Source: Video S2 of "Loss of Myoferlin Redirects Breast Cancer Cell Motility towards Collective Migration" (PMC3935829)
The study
The authors use lentiviral shRNA to deplete myoferlin (MYOF), a membrane-associated ferlin-family protein, in the invasive human breast cancer line MDA-MB-231, and test what this does to cell motility, adhesion, mechanics and tumour formation in mice.

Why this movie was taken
It is the knockdown half of a pair; Video S1 shows control cells carrying a non-targeting shRNA. Cells were grown for 24 h to near confluence in the two chambers of an Ibidi insert. Lifting the insert leaves a cell-free gap with a defined edge on each side, without scratching the cells. Single panel, transmitted light (the paper calls its time-lapse images phase contrast), 10X objective, no fluorescent marker. Coloured arrowheads were added by the authors to mark cells; the paper does not explain the individual colours. One frame every 10 min; the printed clock (h:min:s) runs from 00:00:00 to 23:50:31. Scale bar 20 µm.

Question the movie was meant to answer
How do myoferlin-depleted cells move, individually and relative to their neighbours, once the gap is opened?

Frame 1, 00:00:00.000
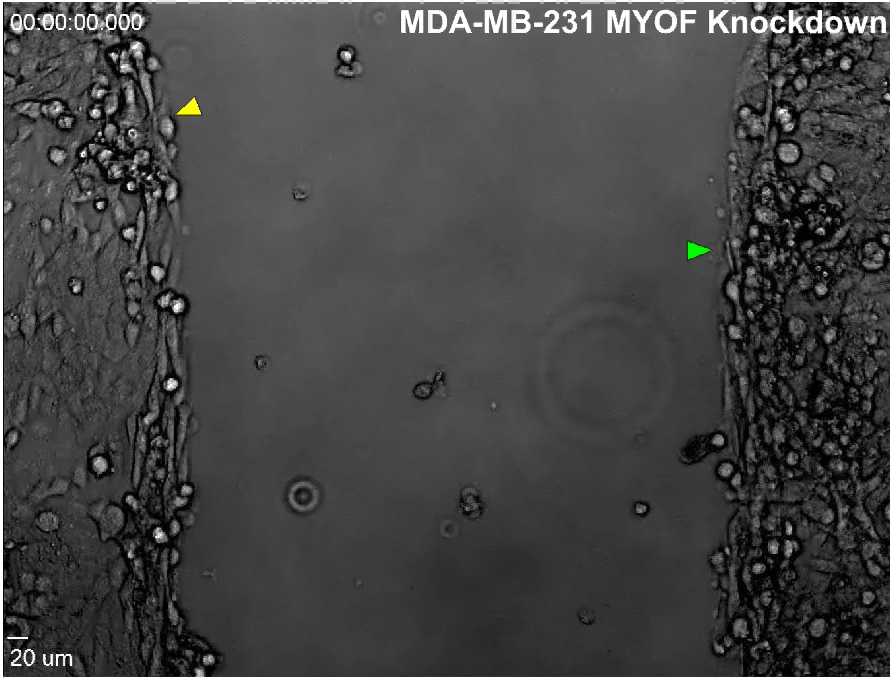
Two sheets of myoferlin-depleted breast cancer cells face a strip of open substrate about half a millimetre wide, and free space is the main new cue because the edge was never scratched. MDA-MB-231 cells are mesenchymal and normally have little E-cadherin, and they usually enter a gap singly: Rac- and Arp2/3-driven actin pushes out a lamellipodium, integrin adhesions grip, and myosin II pulls the rear free. Earlier work on this line found that myoferlin depletion raised E-cadherin, lowered vimentin and fibronectin, and gave flatter, polygonal cells with broad lamellipodia (PMC3384637). Myoferlin is a C2-domain membrane protein linked to vesicle fusion, membrane repair and receptor trafficking, so its loss could alter protrusion, adhesion turnover or the hold between neighbours. The movie tests whether cells now leave alone or advance together.

At time zero migration has not visibly begun. The border cells on both sides, including the two marked ones, are spindle-shaped and lie along the edge, probably because they had aligned against the insert wall; none has an obvious broad protrusion into the gap. Behind them cells are densely packed, especially on the right, with many round, refractile cells that could be dividing, weakly attached or dying; a still frame cannot separate these. The few isolated bodies in the gap are probably loose cells or debris, not migrants.

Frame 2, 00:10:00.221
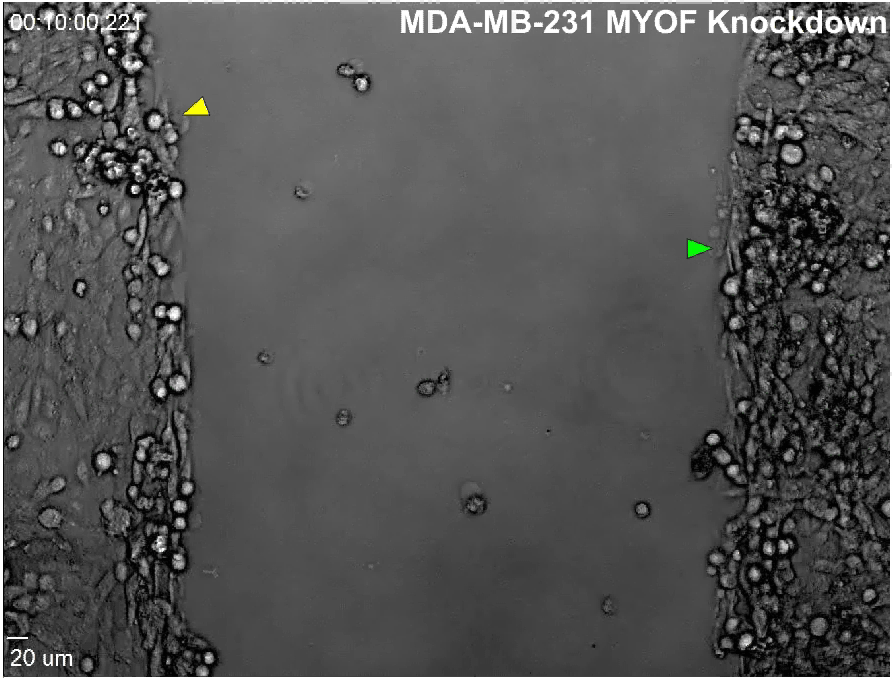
The myoferlin-depleted sheets have not begun to migrate in these first ten minutes. The borders have shifted by a few micrometres at most, no cell has left either sheet, and the spindle cells still lie along the edge. Near the marked cell on the right, only faint, thin outlines lie on the gap side. They could be early lamellipodia, but are too indistinct to count as protrusion. A delay is plausible, because cells usually have to turn their Rac-driven actin and new integrin adhesions toward the open side before the body moves.

The clearer change is that more cells along the borders, especially the left, now look round and refractile. So many together are unlikely to be mitoses. Some cells may have contracted and loosened their adhesions after the insert was lifted, or loose cells may have settled there; a focus shift may add to it. Bodies in the gap shifted or newly appeared, supporting the reading that they are loosely held rather than crawling.

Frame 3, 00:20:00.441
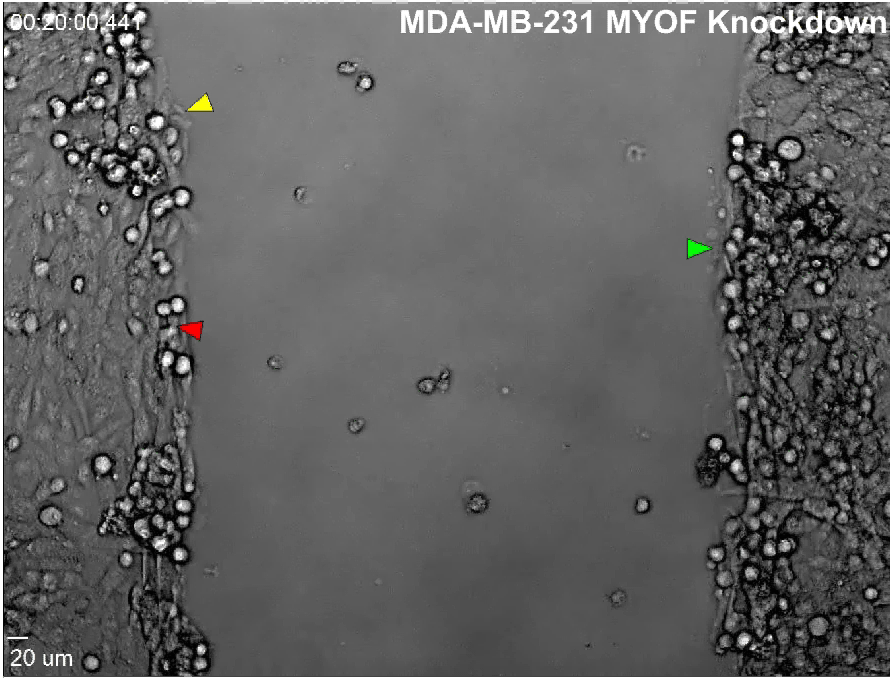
The border of the myoferlin-depleted sheets is mainly contracting, but the first protrusion has also begun. On the left, the two pairs of round cells flanking the newly marked cell have drawn roughly 20 µm closer as the material between them shortened. Farther along that border, loosely arranged cells have gathered into a tighter clump, leaving flat, spread cells exposed beside it and straight strands running from its lower side. The pile near the marked cell on the right has also compacted. Meanwhile the upper marked cell on the left puts a thin, curved lamella about 10 µm past the border, and a neighbour does the same, so protrusive actin is probably already active there. No cell body has moved into the open strip.

The contraction probably reflects myosin II tension in cells heaped against the former insert wall, with their mutual hold exceeding their grip on the substrate; the strands could be stretched cells or retraction fibres. It adds weight to contraction as one cause of the rounding noted earlier, although changes on handling or cell death could contribute. Without the control, none of this can be assigned to myoferlin loss.

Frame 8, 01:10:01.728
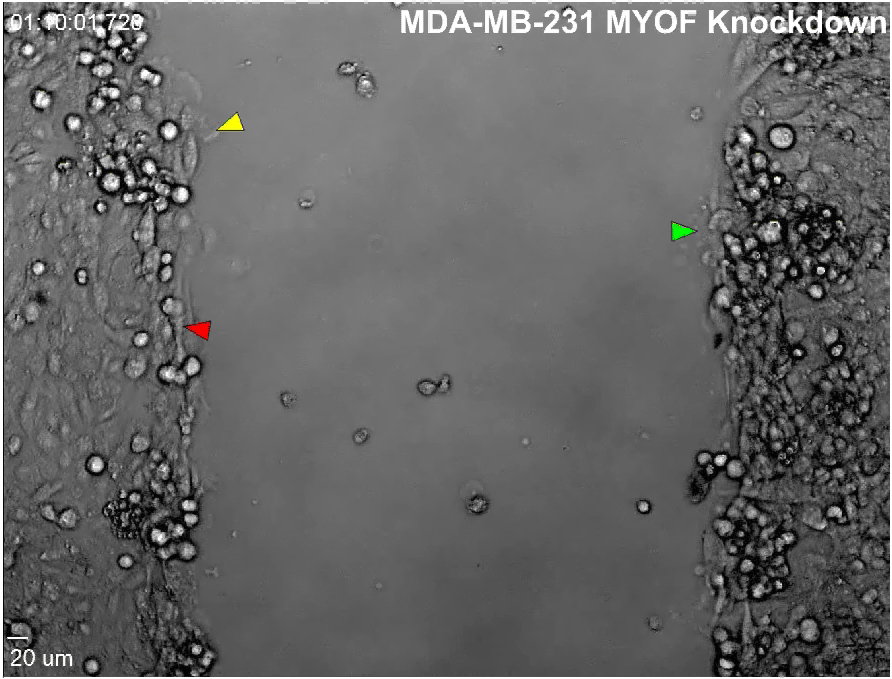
The myoferlin-depleted cells have begun to spread into the gap, led by thin, flat cells at the borders rather than the rounded cells heaped behind them. The upper marked cell on the left extends a broad, faint lamella, its tracked front advancing roughly 35 µm obliquely in 50 minutes. On the right, the marked cell and its neighbours push out overlapping thin outlines by about 15–20 µm, so the faint outlines noted there earlier were probably early protrusions. The low contrast fits thin, Rac- and Arp2/3-driven lamellae on new integrin adhesions, though neither is visible here.

The response is uneven: the lower marked cell on the left barely advances and stays aligned with the edge. No cell has clearly separated from either sheet. Meanwhile the heaps keep compacting, exposing flat cells on the right, so contraction and protrusion run side by side in different cells. It is too early to call this collective migration, because invasive cells also start by spreading while still touching neighbours.

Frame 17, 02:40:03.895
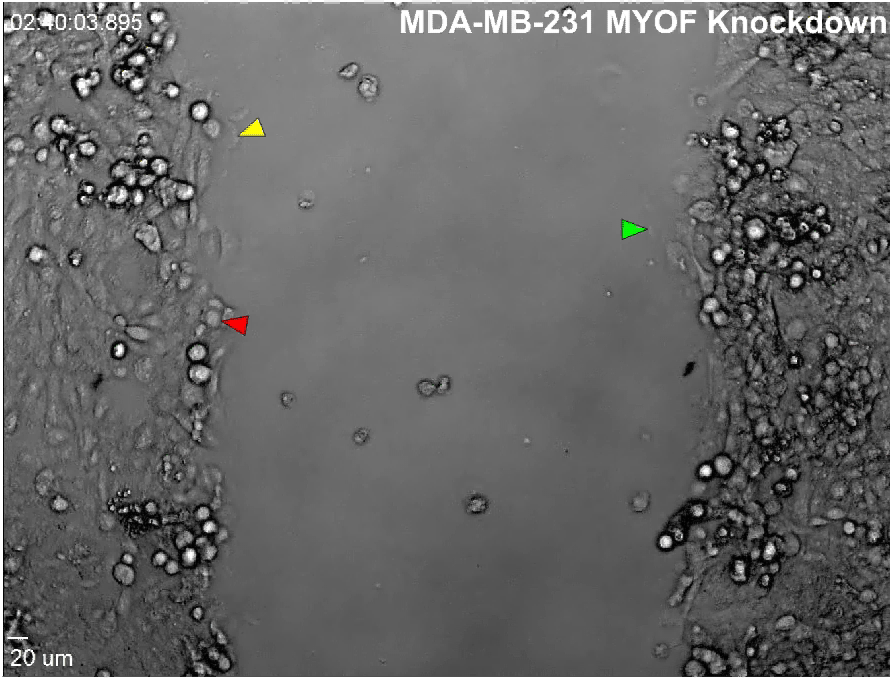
The myoferlin-depleted border cells are now moving their bodies into the gap, not just extending lamellae, though at different times and speeds. The marked cell on the right creeps at first and speeds up after about two hours, its tracked front gaining roughly 50 µm overall. The lower marked cell on the left, static earlier, advances about 40 µm fairly steadily. The early leader above it gains only about 20 µm and nearly stalls; its paler, rounded body now sits just behind its front, probably because myosin II pulled it forward while protrusion slowed.

Neighbours spread too, and both borders advance without any cell clearly breaking free, which fits continuous contact but does not prove cell–cell cohesion.

One round body in the gap near the right sheet flattened and broadened in place, so it is probably a live cell gaining integrin adhesion, not debris. The dark clump nearby swings out and back, suggesting a loose tether rather than crawling.

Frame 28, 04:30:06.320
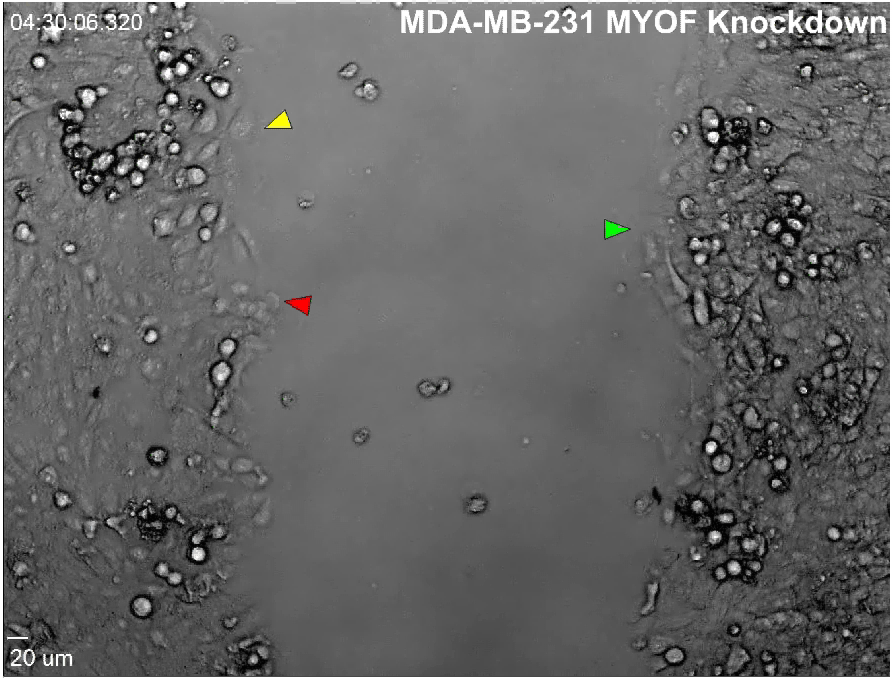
The myoferlin-depleted sheets keep advancing, and leadership has passed to a cell that began slowly. The lower marked cell on the left waits about 20 minutes, then its tracked front gains roughly 45 µm in 40 minutes and slows, for about 65 µm overall. Several bodies follow closely behind it as a blunt tongue, and two round cells beside it shift gapward, probably carried by spreading cells beneath. This suggests coordinated movement, perhaps a leader pulling on its neighbours, although cells migrating independently into the same space could look similar.

The upper marked cell advances steadily by about 25 µm as it flattens. The right-hand one first holds or slips back, then nets only about 15–20 µm, consistent with protrusion and retraction alternating. Still no cell clearly detaches.

Behind the left border, the heaps join into a crescent, so loose cells remain mutually attached while the flat layer moves. The dark clump on the right stays near its place as its cells rearrange, so the loose tether still fits. A separate small dark fleck slides about 115 µm along that border to near the clump, smoothly and without any cell shape; it is probably debris carried passively.

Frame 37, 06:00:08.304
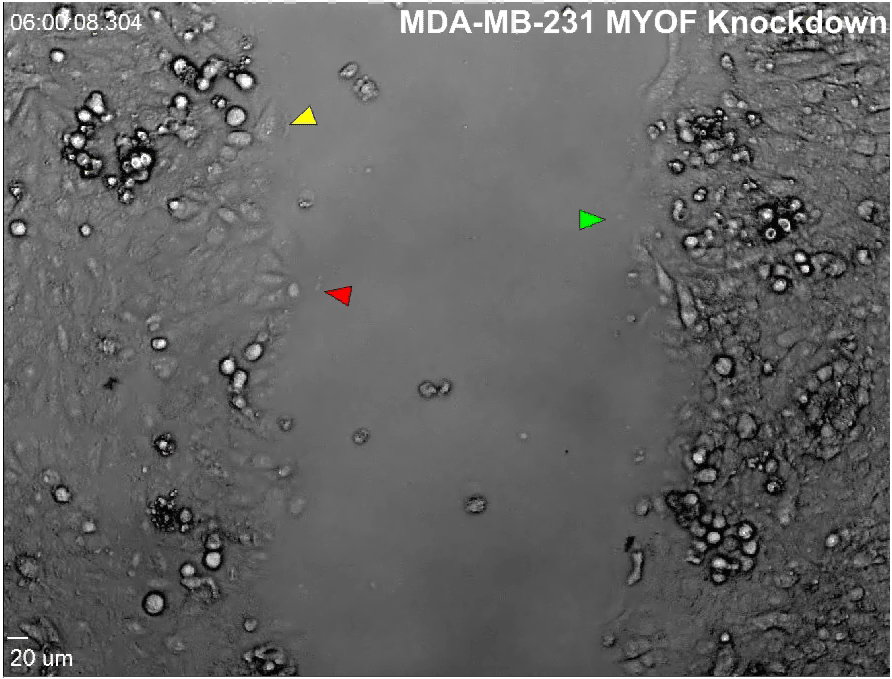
The myoferlin-depleted cells keep closing the gap as continuous fronts, and the marked leader on the left is extending a long, thin lamella. Its tracked front gains roughly 40 µm, steadily at first and slightly faster in the last 20 minutes. Its pale body now trails about 30 µm behind, so protrusion is probably outrunning myosin-driven body movement. The compact tongue behind it has loosened into flat, elongated cells fanning toward the gap, yet none clearly breaks contact. This fits neighbours following a leader, but not necessarily firm junctions.

The upper marked cell barely advances for 30 minutes, then gains about 20 µm. The right-hand one progresses steadily by about 25 µm, without its earlier slipping.

Between the two left leaders, paired round cells flatten into spindles, so some rounded cells were viable and regained adhesion. The crescent behind them breaks up as part of it compacts, probably because contraction overcame its weaker links. Below the lower leader, one large round cell gives way to two smaller ones; this may be division, but a collapsing adjacent strand could have supplied one.

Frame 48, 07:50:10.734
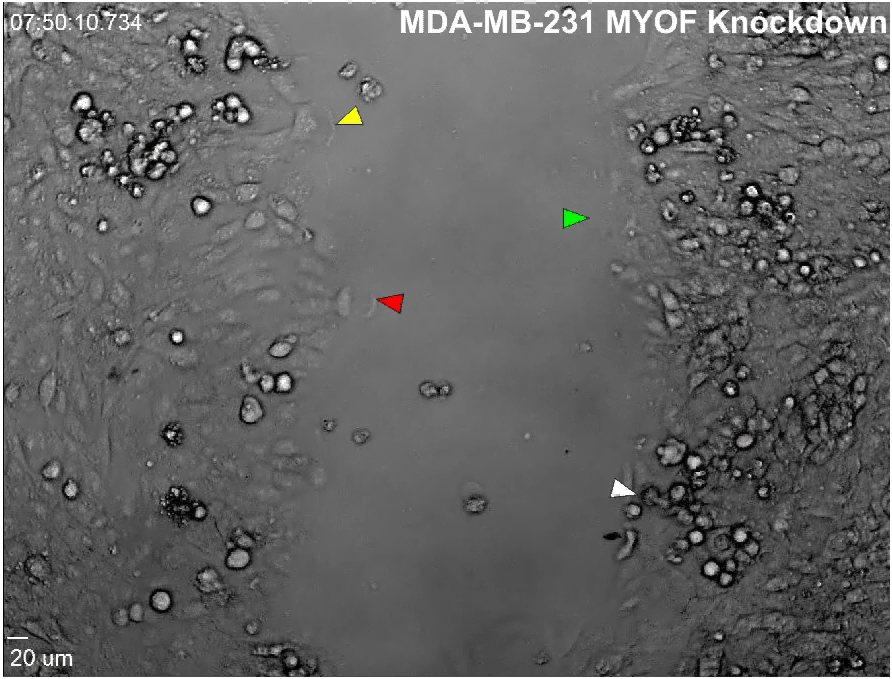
The myoferlin-depleted cells on the left are moving steadily now, with front and body coupled. The lower leader's tracked front gains roughly 50 µm at about 30 µm/h, and its body keeps pace about 30 µm behind. Protrusion is therefore no longer outrunning the body, probably because myosin-driven advance and rear release now match lamellar extension. Its body has broadened across the direction of travel behind a thin, curved leading edge. Elongated followers converge on it without an obvious gap, strengthening the case for coordinated advance, although contact alone cannot show pulling.

The upper leader nearly matches it, gaining about 45 µm as its body becomes polygonal and its rear stays stretched toward its neighbours. The right-hand cell gains only about 15 µm and stalls in the last 40 minutes. Lower on that border, the newly marked cell edges gapward by about 20 µm over 50 minutes.

Behind the lower left border, a newly rounded cell becomes two smaller, paler ones, probably by division, so proliferation may contribute slightly to closure.

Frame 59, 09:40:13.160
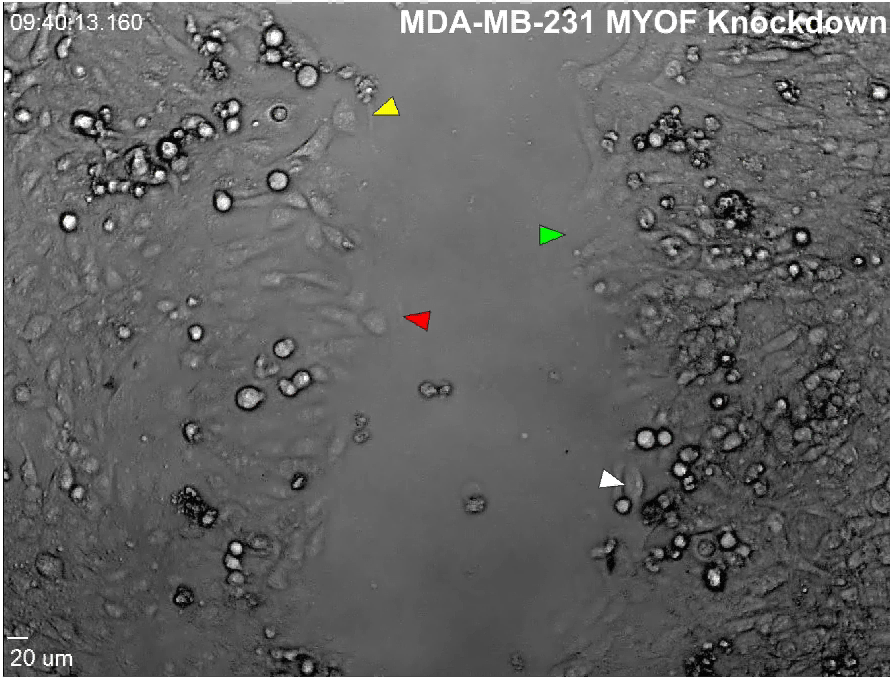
The myoferlin-depleted fronts are still advancing in step, but the leaders' speeds have evened out. The lower left leader slows to about 17 µm/h, gaining roughly 30 µm. Its compact body stays behind a short lamella, with elongated followers aligned behind it. The upper leader gains nearly 40 µm, mostly in the last hour. The right-hand cell's stall ends after about 08:40: it moves roughly 25 µm in 40 minutes, then pauses, suggesting renewed protrusion and adhesion rather than lasting arrest. No marked cell has clearly broken away.

Lower on that border, a flat, elongated marked cell appears beside the heap and gains only 10–15 µm. A rounded cell probably spread, or the heap uncovered it.

Just above it, a large cell that is round and blebbing at first becomes smooth, elongates by 09:00, and is two round cells from 09:10. They are unequal, roughly 17 and 13 µm across by 09:40. This is probably a division, though an uneven one, and supports some refractile cells being mitotic; one division contributes little to closure.

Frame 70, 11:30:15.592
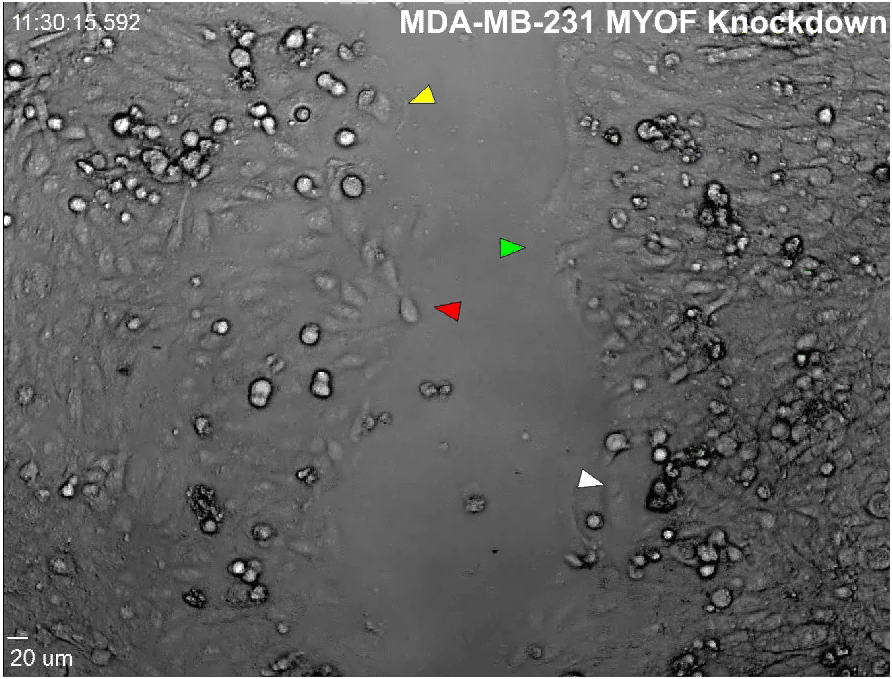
The myoferlin-depleted fronts keep converging, and the lower left leader now heads a chain rather than a broad tongue. Its tracked front holds about 17 µm/h, but its body has narrowed to a teardrop with a thin tail reaching an elongated follower behind it. Tail tension while contact persists would produce this shape; it could come from a neighbour holding on or from slow rear adhesion release. Neither proves firm junctions, and no marked cell has clearly detached.

The upper leader gains nearly 40 µm steadily. Just behind it, at least two large round cells, probably three, elongate and become pairs between about 10:10 and 10:30, so cells divide close to an advancing front without halting it. The right-hand cell waits about 20 minutes, gains roughly 20 µm in the next 20, then creeps a similar distance, again alternating bursts and pauses. The lower right cell gains about 20 µm, still flat and elongated along the edge.

The two daughters of the earlier division there dim and separate; the gapward one puts out a short process, so it is regaining adhesion. Farther behind the left front, a large round cell becomes two-lobed by about 11:10, which could be another division or blebbing.

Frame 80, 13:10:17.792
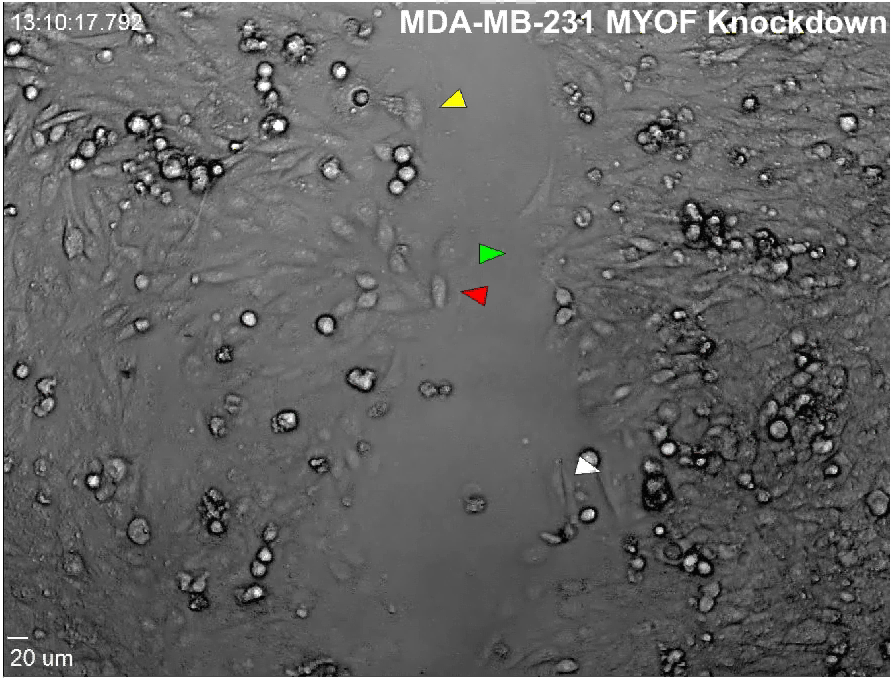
The myoferlin-depleted lower left leader frees its stretched rear while its followers stay close. By about 12:00 the thin tail has shortened into the body, which then becomes an oval across the direction of travel. Its front gains about 30 µm, near its earlier speed, so adhesion release or slackening contact probably relieved the tail tension without a forward spring. Flat cells still reach toward its rear, and no marked cell clearly detaches.

The upper leader also gains about 30 µm steadily and the right-hand cell about 20 µm; above it, a neighbour extends a pointed lamella. The lower right cell shifts only about 15 µm, mostly along the edge.

Between the left leaders, a large round cell becomes two between 12:20 and 12:40; another probably divides on the right by 13:10. The two-lobed cell noted earlier does not divide: from about 12:20 it shrinks into a dark, irregular body, and by 13:10 a round core carries a granular fringe of small blebs. It is probably dying, since apoptotic cells shrink and bleb this way. The daughter with a process is round again, making its adhesion uncertain.

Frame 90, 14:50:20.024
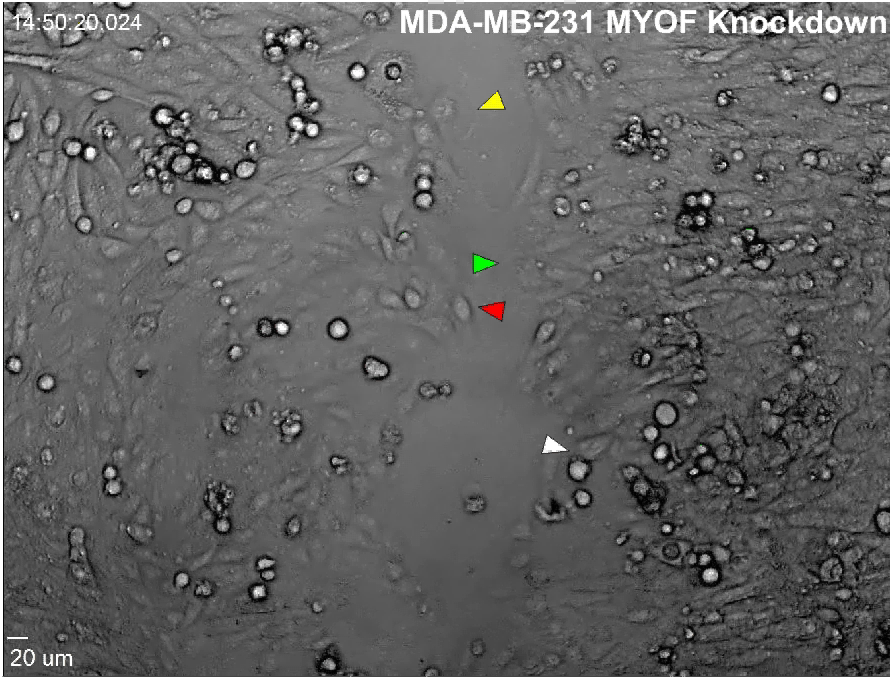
The opposing myoferlin-depleted fronts are nearly meeting mid-strip, with the marked lower left leader and the right-hand cell now about 20 µm apart across the gap, down from 45. The leader gains only about 20 µm, angling along the strip with a flat follower close behind. The right-hand cell stalls, advances after about 13:40, then slips slightly, netting under 10 µm. The upper leader steadily gains nearly 40 µm. The lower right cell first moves along the edge, then turns gapward after 14:00, gaining about 25 µm.

Heaps well behind both borders drift gapward by about 15–35 µm, probably carried by flat cells beneath. This suggests that rows behind the leaders are moving too, strengthening the case for coordinated advance without proving junctional pulling.

The round pair on the right border flattens into pale ovals, consistent with daughters regaining adhesion after division. Behind the left front, a round cell gains a granular, blebbing companion at about 14:10. The pair looks unequal in texture, so a loose dying neighbour or blebbing explains it better than division.

